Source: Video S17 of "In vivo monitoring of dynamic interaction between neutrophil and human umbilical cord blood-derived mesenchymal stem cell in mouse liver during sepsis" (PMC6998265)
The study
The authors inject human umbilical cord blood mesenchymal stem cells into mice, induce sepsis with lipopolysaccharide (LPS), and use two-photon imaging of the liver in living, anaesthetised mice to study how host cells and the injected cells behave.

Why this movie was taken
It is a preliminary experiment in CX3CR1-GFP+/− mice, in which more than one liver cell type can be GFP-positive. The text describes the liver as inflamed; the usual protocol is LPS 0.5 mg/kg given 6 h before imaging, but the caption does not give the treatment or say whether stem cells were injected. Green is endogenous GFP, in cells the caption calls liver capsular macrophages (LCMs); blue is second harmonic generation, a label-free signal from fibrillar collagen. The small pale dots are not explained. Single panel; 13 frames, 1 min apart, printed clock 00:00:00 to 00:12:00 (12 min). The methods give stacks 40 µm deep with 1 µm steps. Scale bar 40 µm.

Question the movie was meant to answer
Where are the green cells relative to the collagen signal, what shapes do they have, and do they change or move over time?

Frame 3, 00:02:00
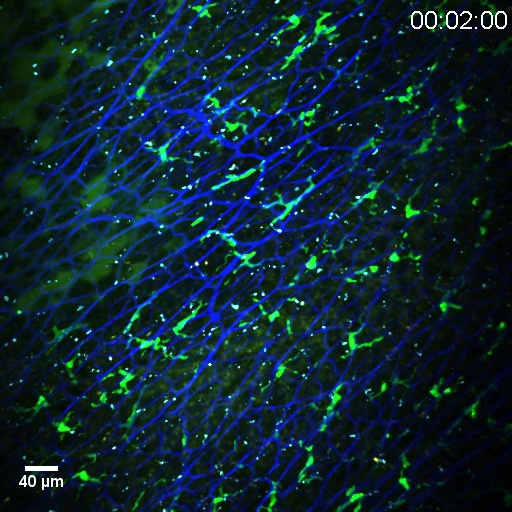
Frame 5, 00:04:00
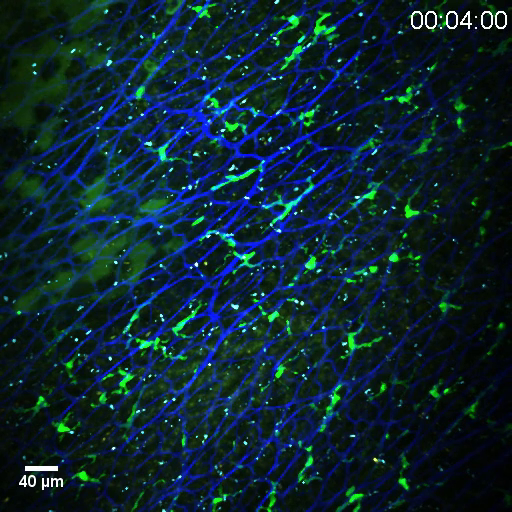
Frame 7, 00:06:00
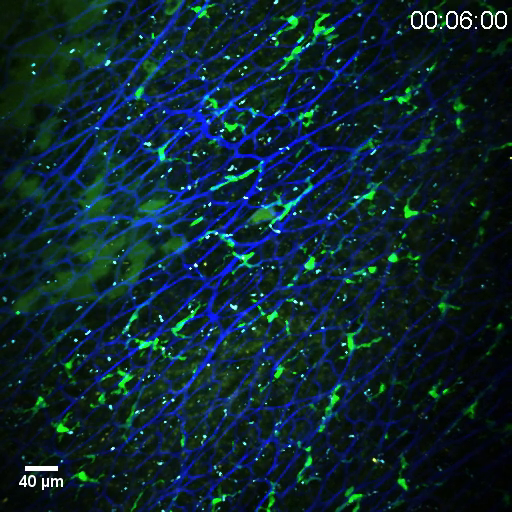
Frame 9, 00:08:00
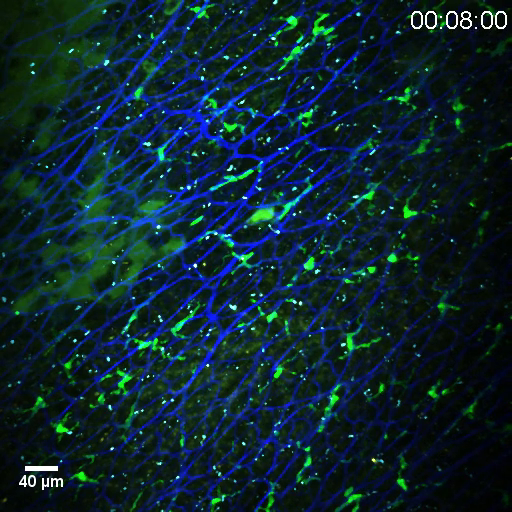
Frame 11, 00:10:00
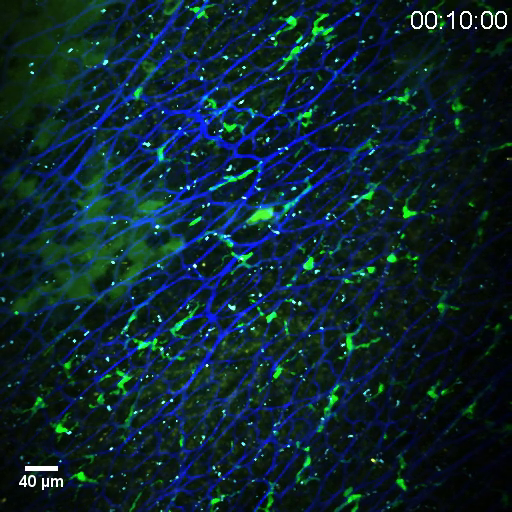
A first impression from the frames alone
The bright neighbour brightens in two steps, and the second coincides with the forked LCM losing its arms. Seen: a faint, bounded, cell-sized area appears beside an intact LCM at 5-6 min. It then becomes by far the brightest patch in the field at 7-10 min, the interval in which the LCM loses several arms. Other patches stay dim. Known: damaged cells can gain broad autofluorescence, and soluble GFP escapes through a permeable membrane. Inference: the first step may be autofluorescence of a stressed mesothelial cell or hepatocyte. The larger second step may add GFP that leaves the LCM and enters a neighbour that is already permeable. That would be an unusual local macrophage-to-neighbour transfer of cytosol. The earlier notes judged GFP unlikely as the main source because the emission is too broad, but a mixture that changes with time was not tested. Greater autofluorescence alone remains the simpler explanation.

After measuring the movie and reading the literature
Bright neighbour is probably autofluorescence, not transferred GFP
One cell beside a fading liver-surface macrophage becomes very bright within about five minutes, but its colour, its single smooth rise and similar brightening in a control movie fit autofluorescence of a stressed cell better than green protein passed on by the macrophage.

What could not be tested comes first: there are no raw stacks, GFP-negative mice, spectra, viability dye or laser-power series, and this is a single pair of cells. Cause and cell identity are therefore inferred.

The event is real. Beside one forked liver capsular macrophage (LCM), a cell-sized area lights up in place from frame 6 and becomes by far the strongest gain in the field. Meanwhile that macrophage loses its arms and then most of its body signal.

The timing was misread. The neighbour rises by 56, 42, 41 and 42 grey levels per minute and then flattens; there is no second step. Arm loss overlaps the ramp without accelerating it, and the macrophage body fades mainly after the neighbour has flattened. Projected gain exceeds projected macrophage loss at every lit frame, though such sums are only a guide and up to 24% of the area is clipped at frames 10-12.

Colour favours autofluorescence but is not clean. Macrophage GFP barely enters the red display channel (slope 0.06), whereas the neighbour's cumulative gain holds 0.28-0.33 red per green. Minute by minute the ratio falls from 0.33 to 0.24. Two of three dim patches in the same field fall by a similar amount; a third and an upper-left patch do not. In the control movie 48 of 55 brightening tiles fall, but only 6 by as much. A small late GFP share therefore cannot be excluded; nothing requires it.

Other cells brighten without a donor. In control Video S19 cells light up gradually in place with nearly the same colour, and 38 of 55 brightening tiles had no detected GFP object nearby. Conversely, one upper-right macrophage falls to 16% with only faint haze and no bright recipient.

The best reading is autofluorescence of a stressed cell. Repeated multiphoton scanning is known to raise endogenous fluorescence, including in living mouse cortex, so laser damage leads. But three of four comparable movies, scanned for longer, show no such brightening, so handling or ischaemia remain open and I put laser damage at about even odds. The macrophage's own loss exceeds the field median, yet fading and nearby brightening do not correlate across 29 LCMs.

The paper does not mention the event; Figure S3a uses a frame without it. The practical lesson is limited: in this movie and in S19, a diffuse green cell-sized area should not be taken for GFP without a spectral or GFP-negative control.

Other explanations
1. LCM GFP entering a permeable neighbour as a material part: about 6%. For: contact, overlap of arm loss with the ramp, and the late colour drop, which taken alone would allow roughly a third GFP. Against: overall colour; gain exceeds projected LCM loss at every lit frame and stops while loss continues; 1 LCM at (406,95) falls to 16% with only faint haze and no bright recipient. A small admixture cannot be excluded.
2. Depth drift bringing in a bright cell: about 5%. For: 2-4 px lateral steps at frames 7 and 12; collagen near some fading LCMs blurs. Against: ramp starts at frame 6, before the step; steady outline; collagen near the fork falls 11%, as far away (11%), and less than at right (20%). Depth was not measurable.
3. Bleaching as the whole LCM loss: unlikely. The median of 29 LCMs keeps 82%, the fork mask 198 to 105. Bleaching may explain the early steady decline.
4. A GFP-positive cell arriving: about 1%; the area brightens in place with the wrong colour.

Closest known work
Nearest opened: PMC4208781 (passages). Same: gradual in-place rise of endogenous two-photon fluorescence over minutes of repeated scanning, including living mouse cortex, read as photodamage. Differs: brain and glioblastoma, 781 nm picosecond laser, no GFP macrophage beside the cell. Left as new: only one liver example beside a fading LCM, cause untested.
PMC10939229 (opened, front passages only): microscope with inline photodamage monitoring; background only.
PMC2726631 (title and abstract opening only): GFP from implanted stromal cells taken up by macrophages; opposite direction.
PMC10945343 (abstract opening only): hepatic CX3CR1-GFP cells in fibrosis.
My searches found no paper on GFP passing from an LCM to a neighbour; they cover titles and abstracts only.

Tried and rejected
Second step: none; one ramp then plateau. Colour change: found in the patch, in 2 of 3 dim patches to a similar size, rarely as large in control tiles; inconclusive. Direction of entry: at frame 6 the far third is slightly brighter (105) than the near third (89), the near third leads from frame 7 (145 against 128); ambiguous. Spatial link between LCM fading and brightening: none across 29 LCMs. Collagen loss as a sign of defocus: not specific. One of 5 control hot spots, (111,214), ends at ratio 0.16 and was not explained; possibly a GFP cell.

